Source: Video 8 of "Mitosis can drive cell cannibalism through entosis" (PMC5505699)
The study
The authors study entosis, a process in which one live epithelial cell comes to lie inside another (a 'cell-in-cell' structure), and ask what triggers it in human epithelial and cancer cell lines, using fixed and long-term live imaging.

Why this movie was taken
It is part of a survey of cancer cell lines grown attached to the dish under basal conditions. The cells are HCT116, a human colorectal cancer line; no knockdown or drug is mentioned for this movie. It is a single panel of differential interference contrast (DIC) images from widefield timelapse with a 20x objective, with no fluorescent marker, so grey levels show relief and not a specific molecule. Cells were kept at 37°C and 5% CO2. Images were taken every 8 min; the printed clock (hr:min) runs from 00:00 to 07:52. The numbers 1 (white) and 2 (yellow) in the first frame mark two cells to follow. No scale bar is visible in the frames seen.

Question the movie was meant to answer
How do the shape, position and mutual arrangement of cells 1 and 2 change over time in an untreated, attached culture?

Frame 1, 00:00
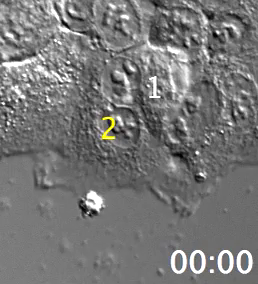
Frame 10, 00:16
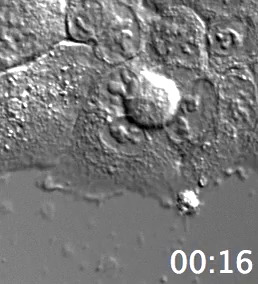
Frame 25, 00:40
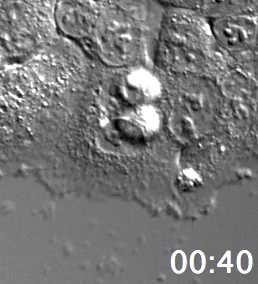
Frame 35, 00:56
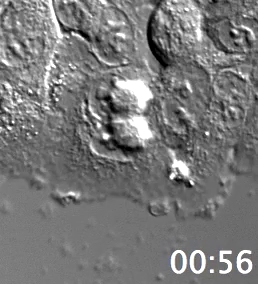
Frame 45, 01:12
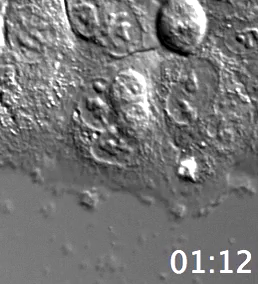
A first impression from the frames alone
Both daughters of a dividing cell end up inside an attached neighbour about 50 min after cleavage. Seen: cell 1 rounds by 00:16 and is cleaved by 00:40. Its daughters stay compact, lose height by 01:12 without widening, and lie within a smooth boundary by 01:28. Cell 2 stays spread throughout. Known: entosis was described mainly after matrix detachment, and mitotic cells round up, loosen adhesion and stiffen. Inference: mitotic de-adhesion and tension can supply the mechanical imbalance without detachment. This is one unperturbed event, so cause is not shown.

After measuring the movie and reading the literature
Dividing cancer cell enters its attached neighbour
In one filmed event in an untreated dish of colorectal cancer cells, a cell rounds up, divides on top of a spread neighbour, and both daughters then appear to sink into that neighbour, which is the event the source paper made the movie to show.

What cannot be shown comes first. DIC has no depth, so whether the daughters are inside cell 2 or on it cannot be tested directly, and one event cannot show cause. A ring score that I ran as a check failed: it did not separate the obvious late vacuole from background, and scored as high before enclosure as after. The ring is therefore a judgement by eye.

The sequence itself is clear, in one of one marked HCT116 event. Cell 1 leaves its spread state, is a sphere by 00:16 and is cleaved by 00:40. The daughters do not respread. They close up, lose height, and by 01:20-01:28 lie within a contour that also surrounds the nuclei of cell 2. The one display fault, a brightening near 03:28-04:00, lies outside this period.

The timing needs loosening. Relief falls from 177-182 when round to 126 at 01:28 and 85 at 02:40, and this fall survives shifting the measuring window. A close ring round the pair is clear by eye only from about 02:32. Fifty minutes is the early end of a range reaching about two hours. The relief is not monotone: it rebounds at 03:12 and again at 05:52. The host nuclei move apart from 45 to 69 px but are back to 43 px at 06:40, so I no longer count this as strong evidence. The best support for entry is the clear halo round two granular bodies at 06:40-07:12.

In the same field one of two dividing cells is engulfed; the other is partly out of view. Five of five other movies opened, four in 16HBE and one in MCF7, show entry linked to division, but all were chosen as examples.

The first reader's idea is the source paper's own claim. Its Fig 6b prints this event, with both daughters marked inside cell 2 at 04:24, and the text reports basal entosis in attached HCT116 coincident with division. The proposed test of blocking entry to mitosis was done in MCF7 and altered 16HBE, and prometaphase arrest raised entosis in 16HBE and, for taxol, MCF7. I saw no such HCT116 counts. Detached interphase 16HBE cells rarely entered a monolayer, so de-adhesion alone is too simple.

One side detail: cell 2 seems to have two nuclei before engulfment, or the pair of nuclei may belong to two cells. One unstained example decides nothing. The finding is already reported.

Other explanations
1. Daughters lie on or under cell 2: about 7%. For: no z data, relief still 108-126 at 01:28, ring score uninformative. Against: ring by eye from 02:32, late halo.
2. Ordinary respreading on the dish: about 1%. Against: the pair stays compact for hours.
3. Display, focus or splice artefact: about 1% in frames 1-55. 
4. Something else: about 1%.
Variant within the main reading, not an addition to these: the two 'cell 2' nuclei belong to two cells that enclose the pair together, about 20%. For: a line between the nuclei at 02:16 and 06:40, and the two nuclei with separate outlines at 02:48-06:56. Against: the authors' single outline.

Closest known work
PMC5505699 (opened): the source and nearest paper; same event, same conclusion. Nothing in the finding is left as new, except a looser timing bracket for this one event.
PMC5624876 (opened, passages): entosis stages in attached A431 and MCF7, 13 MCF7 cells followed; structures were selected after formation, so the division trigger is not followed.
PMC9102690 (opened, passages): review crediting mitotic entosis to the source and linking it to mitotic stiffening.
PMC9816111 (not opened; abstract): entosis-like structures with disturbed mitosis in Pals1-mutant mouse brain.

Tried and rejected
Closed-path ring score: failed its positive control. Relief as proof of entry: rejected, flattening lowers it too and it rebounds after 02:56. Lasting displacement of host nuclei as proof: withdrawn, spacing is back to 43 px at 06:40. Second dividing cell as a clean control: cut by the frame edge. Interphase reference after about 02:00: unsteady, reaching 125 late. Searches for HCT116 live entosis and for multinucleate hosts before engulfment gave nothing nearer than the source.

